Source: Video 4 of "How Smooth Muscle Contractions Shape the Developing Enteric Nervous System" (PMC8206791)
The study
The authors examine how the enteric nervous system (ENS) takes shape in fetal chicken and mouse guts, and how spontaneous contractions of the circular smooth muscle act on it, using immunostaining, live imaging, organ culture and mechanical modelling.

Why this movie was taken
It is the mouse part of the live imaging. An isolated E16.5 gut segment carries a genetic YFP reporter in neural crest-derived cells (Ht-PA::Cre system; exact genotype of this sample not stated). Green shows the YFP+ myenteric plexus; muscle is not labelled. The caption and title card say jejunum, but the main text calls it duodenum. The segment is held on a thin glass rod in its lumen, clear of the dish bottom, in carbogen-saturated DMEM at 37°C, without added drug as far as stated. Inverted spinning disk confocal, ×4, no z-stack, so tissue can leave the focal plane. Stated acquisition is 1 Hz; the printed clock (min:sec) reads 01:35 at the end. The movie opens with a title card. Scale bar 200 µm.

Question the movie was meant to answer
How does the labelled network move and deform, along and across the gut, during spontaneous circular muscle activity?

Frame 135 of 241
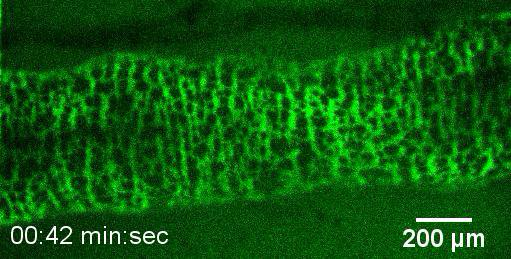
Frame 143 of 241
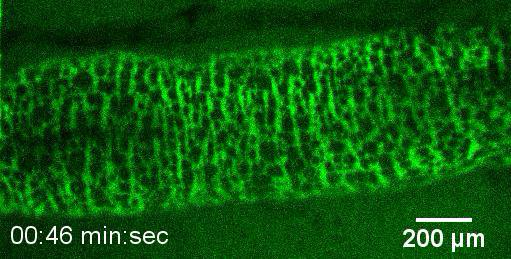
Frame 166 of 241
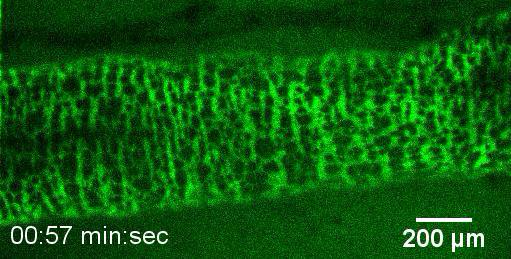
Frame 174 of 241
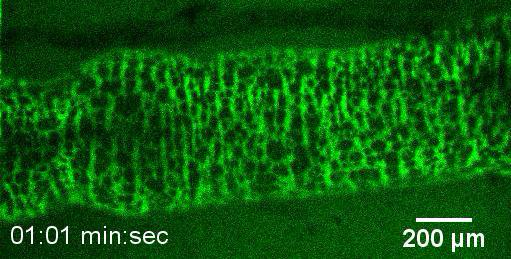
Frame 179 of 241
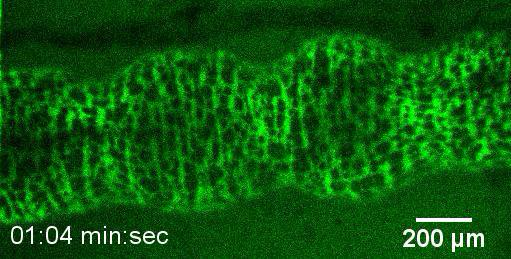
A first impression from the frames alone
Possible concealed conduction: a wave that fades mechanically may still trigger the dip on schedule. Seen: a ring entering at the left at about 46 s largely relaxes by 52 s, leaving a shallow remnant, yet the dip pinches at 53 s, about 7 s after entry. The 16 s wave, whose ring weakened just left of the dip, was also followed by dip contraction about 7 s after entry. Inference: excitation may cross the weakly shortening stretch without much visible force, so wall shape would under-report electrical or calcium spread. Independent dip firing, coincidence, or triggering by displaced fluid remain possible. Two matched delays are weak evidence, and the 37-38 s event does not follow this delay.

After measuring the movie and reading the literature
Gut contraction fades, then another starts further along
In one piece of fetal mouse gut, 1 of 5 squeezes entering from the left faded almost to nothing over a short stretch and a new squeeze started just beyond it about when the first would have arrived, but that far site also fires on its own, so whether a hidden signal crossed is untested.

The question is whether a contraction that fades along a fetal mouse gut can still trigger the next stretch, so that wall shape hides the spread of excitation. The test that would decide it, imaging excitation in the muscle, cannot be done here: muscle is unlabelled. The one general statistical test, with the delay window left free, came out against the claim (p = 0.17).

What is seen is real. Optical-flow strain shows five rings entering from the left and seven contractions at the dip. Three of the five rings fade before the dip and two pass visibly. The 46 s ring shortens the wall by about 20%, decays to about 3% over some 90 µm, and a full contraction starts beyond it at 53 s, 7.0 s after entry. The 16 s ring weakens to 5-8% near the same place and the dip follows 6.6 s after entry. The 37 s ring fades and no dip contraction follows, though the dip had just fired and may have been refractory.

Some evidence favours triggering. The 46 s ring, extrapolated at 84 µm/s, should reach x=180 at 53.1 s; contraction came at 52.9 s. Four of five entries are followed by the dip within 5.3-7.0 s, but two of those rings simply pass. The fading stretch is not weak muscle: it shortens at least 17% when a leftward wave crosses at 7-11 s.

As much speaks against it. The extrapolation misses by 0.8-0.9 s at x=160 and x=200, because the dip closes almost at once, starting near x=180 and spreading slightly back toward the gap, as in the self-started 37 s event. Three of seven dip contractions have no left trigger. The dip's two previous intervals predict 52.2 s. Motion in the gap matches the 37 s event. A trend of shorter delay after longer rest fails if the barely visible 37 s motion at x=120 is not counted.

No comparable gap appears in the four other movies, none matched. The source paper's Fig. 5 and supplement contain no such analysis. The nearest opened paper, PMC7494877, describes waning, lag and termination at low-coupling points in adult intestine. Silent calcium waves are known at E12.5, but contraction accompanied all of them at E14.5 (PMC11458798).

Verdict: a real local fading in one gut, a fetal example of a known kind. Hidden conduction rests on one near-complete event and is not separable from independent firing.

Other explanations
Independent dip firing (about 50%): for: 73 s and 37 s firings; previous intervals predict 52.2 ± 0.4 s against 52.9 s observed; focal start near x=180. Against: observed is 0.7 s late on that clock, which rests on two intervals, and later intervals (12.4, 8.7, 12.1 s) break it.
Delayed or concealed conduction (about 40%): as in the best explanation; the strictly silent form is less likely than weak, partly visible conduction.
Mechanical or fluid trigger (about 10%): for: the wall ahead of a ring widens by 5-10% at the dip before the 59 and 81 s firings. Against: only about +1% at x=180 before the 53 s firing, little before 37 s; pressure not measured.
Out-of-plane contraction (overlaps with conduction): one plane of a tube. The lower edge shows a faint inward track (about 6 px at x=120-140), but flow gives only 2.7 px at x=140 and 1.6 px at x=150. Edge and flow disagree there, so an asymmetric weak ring is not excluded.
Artefact (under 3%): flow, edges and raw frames agree on the main event.
Coincidence of the two matched delays: chance 0.07 for two random entries.

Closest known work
Nearest: PMC7494877 (opened, passages): adult small intestine diameter maps; at low-coupling points contraction amplitude wanes, phase lag grows and some waves terminate. Same: local waning at a site with contraction beyond it. Differs: adult, entrained wave train over many cycles. Left as new: an example in one E16.5 mouse segment, with 3 of 5 rings fading; no mechanism.
PMC11458798 (opened, passages): GCaMP6f embryonic mouse gut; at E12.5 calcium waves gave no detectable contraction in 6/9 samples, but at E14.5 all were accompanied by distinct contraction; about 50-100 µm/s at E14.5 to E14.5+2. Same: silent calcium waves exist, similar speed. Differs: whole-gut immaturity; the E14.5 result speaks against silent conduction at E16.5.
PMC9465477 (opened, full): simulation of self-firing sites with refractory period and annihilating waves; accounts for a self-firing dip, not for fading (constant-speed waves).
PMC5319669 (opened, passages): chick wave nucleation and annihilation; no gap reported in the passages read.
PMC11903454 (opened, passages): chick caecum; regions have latent rhythms reset by passing waves; fits a site that can be triggered or fire alone.
PMC4740389 (not opened; abstract opening only): weakly coupled oscillators with noise in coupling.

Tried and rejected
Upper-edge tracking near x=160-210 and lower-edge tracking near x=340-400 gave vertical streaks, and threshold lower-edge tracking failed left of about x=70; flow strain was used for amplitudes. The fixed-window p = 0.008 is not relied on, because a free window gives 0.17. Fixed weak muscle in the gap was rejected (at least 17% shortening in the 7 s wave). Residual gap strain as proof of active crossing was rejected (37 s event similar). The delay-against-rest trend was dropped as support, because it depends on counting a -1% motion at x=120 as an activation. Extrapolated arrival was dropped as strong support, because it fits at x=180 but misses by 0.8-0.9 s at x=160 and 200.

